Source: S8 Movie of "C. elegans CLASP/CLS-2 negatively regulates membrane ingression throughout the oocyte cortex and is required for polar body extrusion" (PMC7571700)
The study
The authors film live Caenorhabditis elegans oocytes during meiosis I, the first of two very unequal divisions that discard chromosomes into small polar bodies. They compare controls with oocytes lacking one of three proteins needed for spindle assembly (CLS-2, KLP-18 or MEI-1), to ask how the spindle relates to membrane furrowing and polar body extrusion.

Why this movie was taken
It is one of two example movies of the klp-18(RNAi) condition, in which the kinesin-12 KLP-18 is knocked down by feeding RNAi. Earlier work showed that such oocytes build spindles with a single pole. One oocyte, cut out of the mother (ex utero), is shown in a single panel. Black: plasma membrane (mCherry::PH, inverted display). Magenta: chromosomes (GFP::H2B histone). Spinning disk confocal; each frame projects the 5 planes, 1 µm apart, that cover most of the chromosomes (sum for membrane, maximum for histone). Methods give one stack every 10 s; 34 frames, played at 5 frames per second. No clock or scale bar is visible in the first and last frames.

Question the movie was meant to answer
How do the oocyte membrane, near the chromosomes and elsewhere, and the chromosomes behave over time during meiosis I when KLP-18 is depleted?

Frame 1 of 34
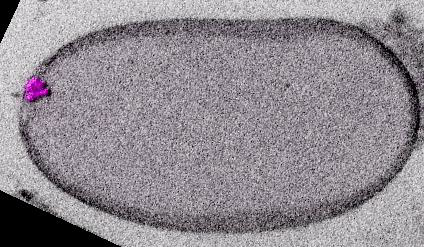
The cell is a single C. elegans oocyte, and it is about to try to discard half of its chromosomes into a tiny polar body. Worm oocytes lack centrosomes, so motors and microtubule regulators normally organise microtubules around six paired chromosomes (bivalents) into a small bipolar spindle, which docks at the cortex. In other work, anaphase brings actomyosin-driven furrowing over much of the cortex, while a contractile ring assembles over the spindle and pinches off the outer chromosome set. KLP-18 helps sort microtubules into two poles; without it, a one-poled spindle should be unable to pull the sets apart in opposite directions. The movie therefore asks whether membrane furrowing and extrusion still proceed.

Here the chromosomes sit in one compact, lobed cluster against the cortex at one end of the oocyte, so they have reached the membrane despite the knockdown. No second set is visible. The plasma membrane is smooth all around, with no furrows, which suggests that the cell is before, or only just at, the start of anaphase cortical contraction. mCherry::PH looks fainter beside the chromosomes, but membrane tilt in the summed planes could cause that. Microtubules are unlabelled, so the single pole is inferred from earlier work.

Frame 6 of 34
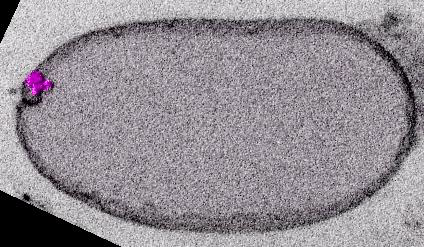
The oocyte has entered the contractile phase of anaphase, and its cortex is furrowing beside chromosomes that have not separated into two sets. About 30 s in, the membrane kinks inward at one flank of the cluster. Over the next 20 s it deepens and hooks around that edge of the chromosomes as a strongly mCherry::PH-labelled fold, while no comparable fold is clear on the opposite flank. This is probably one side of a polar body furrow pulled in by actomyosin, so a normal two-poled spindle would not be needed to start it; neither the ring nor myosin is labelled.

Elsewhere, small puckers appear along both long sides and change position between frames, consistent with the weak, shifting furrows of global cortical contraction. The first show at about 10–20 s, slightly before the fold, so the whole cortex seems to become contractile before a furrow is visible at the chromosomes. The chromosomes stay in one cluster against the cortex, becoming more irregular as one lobe projects slightly inward. This may be loosening or rotation, but it is not segregation. Whether the fold will enclose all, some or none of them is still open.

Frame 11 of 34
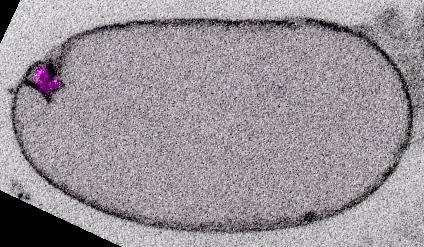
The furrow has become two-sided, and the oocyte is now closing membrane around an undivided chromosome mass. The first fold extends and straightens into a strongly mCherry::PH-labelled line running inward along one side of the cluster. About 20–30 s into this interval the opposite flank thickens and dips, and by the end it forms a step with a dense fold against the chromosomes. This supports the idea of a polar body ring that began ingressing on one side, though the ring itself is unlabelled.

Most chromatin now lies in a pocket under an outer membrane arc, while one lobe points inward through the apparent gap between the fold tips. The cluster has shifted slightly inward and lengthened along that direction, but stays in one piece. With no chromosome-free midzone to close on, the furrow may have to engulf the mass, cut it or retreat.

Elsewhere, short-lived invaginations appear early along the sides and far end, then largely smooth out, suggesting that global contraction is subsiding as local ingression continues. The membrane band along both long sides also narrows, so the cortex has become steeper or is now imaged nearer the cell's equator; some shallow puckers could have left the imaged planes instead of relaxing.

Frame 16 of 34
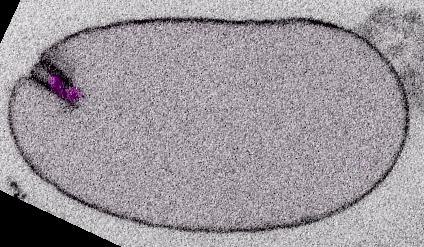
The furrow is deepening into a narrow, membrane-walled tube, and the undivided chromosome mass is travelling inward with it. The two mCherry::PH-labelled folds lengthen into roughly parallel walls along the cluster. In normal worm meiosis I the ring also ingresses deeply as a tube, but around a spindle whose chromosome sets are separating.

Over these 50 s the rounded outer cap flattens and sinks into a notch, leaving a chromosome-free space between it and the cluster. The bent mass straightens into a rod along the tube, with its inner lobe still at or beyond the open mouth. The walls probably squeeze or drag the chromosomes inward. An unlabelled one-poled spindle could also pull them, but it need not: in a control oocyte filmed the same way, the outer chromosome set is likewise carried deep into the furrow. Histone signal drops by about a third, probably because dense membrane overlies the mass or part of it leaves the imaged planes, so brightness is a poor guide to chromatin amount here. A slight waist separates the two lobes, but they remain connected: this is not segregation. The remaining cortex is now smooth, supporting the view that global contraction has subsided.

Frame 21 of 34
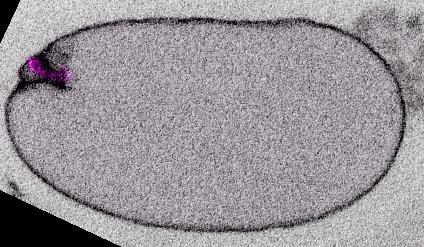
The oocyte has reversed the inward movement: the pocket is now bulging outward and carrying the undivided chromosome mass back toward the surface. The cap comes first, rising out of its notch over about 30 s while the mCherry::PH-labelled walls stay deep and nearly parallel. Over the last 20 s the chromosomes follow. The outer lobe crosses the formerly empty space to the cap, and the inner lobe moves out less far, so the mass stretches into a dumbbell with a narrower middle.

Constriction of the tube probably squeezes cytoplasm and chromatin outward, as in normal polar body extrusion. However, the walls are also losing their symmetry: one stays long and dense, while the other shortens and blurs. The furrow could therefore be starting to relax, or simply tilting out of the imaged planes. The lobes stay connected, and the inner one remains at the mouth, so the mass straddles the closure site. Stretching by membrane fits better than segregation, but the unlabelled spindle could contribute.

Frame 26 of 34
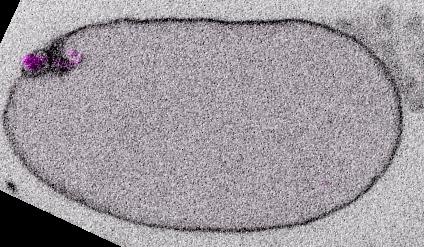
The oocyte is now splitting its chromatin between an outward bulge and the cytoplasm, apparently by constricting membrane across a mass the spindle never separated. For about 30 s the mass remains a dumbbell while its connection thins. Meanwhile the shorter, blurred wall gathers into a dense mCherry::PH-labelled band that swings in between the lobes. That makes continued closure more likely than the relaxation I raised earlier. Over the last 20 s the outer lobe rounds up into a compact ball protruding from the surface, and a membrane-rich neck with little histone signal separates it from the rest.

The inner chromatin is dimmer and irregular: one patch lies among the dense membrane, and another curls beyond it into the cytoplasm. The long wall shortens and blurs as the tube collapses into this neck. The ring has probably squeezed or cut the mass in two, but a thin chromatin bridge could be hidden by the dense membrane or lie outside the imaged planes. Scission is therefore unproven, and the patch at the neck could still go either way.

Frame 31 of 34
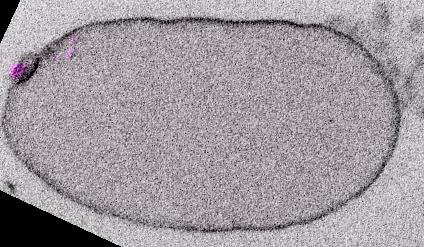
The oocyte now appears to be sealing off a polar body that holds the brighter share of chromatin, while dimmer chromatin stays behind. At first the tangled, mCherry::PH-rich neck still lies between them. About 10–20 s in, weak histone signal runs through it from the outer ball toward the inner patches, so the chromatin bridge I suspected was probably real, and scission was not yet complete at the last note. Within the next 20 s that signal falls to background, and the tangle resolves into a dense, curved membrane beneath the ball, as expected when a constricted neck closes. Abscission itself cannot be resolved, and a thin membrane tail still points toward the retained chromatin. The ball's chromatin fills only the outer end of an oval, membrane-bounded space; the end next to the former neck is empty.

The inner chromatin forms two small patches near the cortex, increasingly distant from the ball, and a third, fainter patch appears beside the tail at the end, perhaps the recoiled remnant of the bridge. About three quarters of the displayed histone signal now lies in the ball. This looks like membrane partitioning an unsegregated mass, probably unequally, though dimness could partly reflect decondensation or chromatin outside the imaged planes. Elsewhere, the cortex makes only slight, passing dents.

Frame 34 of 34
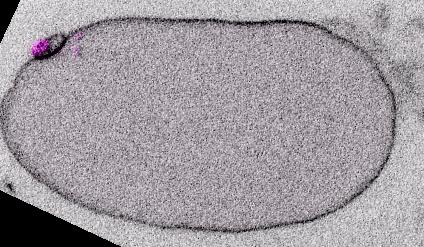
The oocyte ends the movie with a polar body that appears closed, holding the brighter, compact chromatin while dimmer fragments remain in the cytoplasm. Over 30 s the ball does not regress. A dense, curved mCherry::PH-rich floor underlies both it and the chromosome-free, membrane-bounded space beside it, which is either the empty side of the polar body or an adjoining bleb, probably cytoplasm trapped during extrusion. No histone signal clearly crosses that floor, although a fine bridge or open pore would be unresolved.

Over the last 20 s the polar body slides along the cortex toward the retained chromatin, cutting the gap by about 40% as the membrane tail shortens, so the growing separation I noted earlier did not last. A shortening tether or cortical movement could cause this. The third retained patch brightens briefly, comes to lie just under the floor, then fades, leaving one patch against the cortex and one deeper; it may have left the imaged planes.

The remaining cortex is nearly smooth apart from a passing dent. In this KLP-18-depleted oocyte, furrowing and apparent extrusion thus proceeded without visible two-set segregation, probably leaving an unequal chromosome partition. Later regression cannot be excluded.

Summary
A worm oocyte normally pairs a small two-poled spindle with actomyosin furrowing, so that a ring closes between separating chromosome sets. Here KLP-18 is depleted, and the chromosomes stay one cluster against the cortex (0 s). Shallow puckers come and go over the cortex from about 10–20 s, and from about 30 s the membrane folds inward on one flank of the chromosomes. The opposite flank folds by about 70–80 s, and the puckers largely subside by 100 s. By 150 s the folds form a deep tube and the mass has moved inward beneath a sunken cap. The cap then bulges outward, and by 200 s the chromatin follows, stretching into a dumbbell. Between about 230 and 250 s the outer lobe becomes a protruding ball beyond a membrane-rich neck. Weak histone signal still crosses the neck at 260–270 s, then is lost by about 290 s. At 330 s an apparently closed polar body holds the brighter chromatin, while dim fragments remain inside. Constriction probably divided what the spindle had not; the ring, myosin and microtubules are unlabelled.

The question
The movie answers the descriptive question fairly clearly for this oocyte. Near the chromosomes, the membrane furrows from one side and then both (frames 4–11), deepens into a tube (11–16), bulges outward (17–21) and apparently closes around a polar body (26–34). Elsewhere, the cortex makes weak, transient invaginations, mostly in frames 2–10, then stays nearly smooth apart from a few late dents. The chromosomes never form two opposed sets; one mass is drawn inward, stretched and unequally divided (16–31).

Other films of the study help. In both controls two sets already stand apart while the membrane beside them is still smooth, so the single cluster here is a real difference; one control also makes much deeper furrows far from the chromosomes. The other klp-18(RNAi) membrane film ends similarly, with chromatin both in a polar body and inside. In a klp-18(RNAi) oocyte with labelled myosin, a ring assembles around the chromosomes and closes. These few films cannot establish how often this outcome occurs, whether furrow strength is altered, or whether extrusion lasts, and spindle polarity is not shown.

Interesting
1. Membrane closure seems to sever chromatin: a thinning link, a weak bridge, then separate signals, with roughly two thirds to four fifths of the displayed histone signal in the polar body. This could damage DNA or leave aneuploid fragments. Confidence is moderate, since a fine bridge may be hidden and brightness changes with depth and overlying membrane. Known single-pole anaphase draws chromosomes back to the pole (PMC8963883), so it should not by itself make two groups. Full-depth imaging with a midbody marker, followed by DNA-damage staining and chromosome counts, would test it.

2. The furrow starts on one flank about 40–50 s before the other. In the two controls and the other klp-18(RNAi) film the lag looks shorter, roughly 10–20 s, so one-sidedness is not special to KLP-18 loss, and the long lag here may be individual variation. A tilted one-poled spindle might bias the ring, although a ring tilted out of the imaged planes could look the same. Confidence is low. End-on imaging of myosin or anillin with tubulin, in controls and several depleted oocytes, would test it.

3. The cap sinks, then bulges outward before the chromatin moves, and a chromosome-free, membrane-bounded space remains beside the polar body chromatin. A control oocyte also carries its outer set deep into the furrow and back, beside an empty membrane pocket, so these steps probably belong to normal extrusion. Ring constriction may push cytoplasm into a softened cap, so that outward flow carries chromatin. The order is clear, the cause is not. Tracking cytoplasmic particles and cortical myosin, or acutely inhibiting myosin at the tube stage, could distinguish flow from spindle pulling.

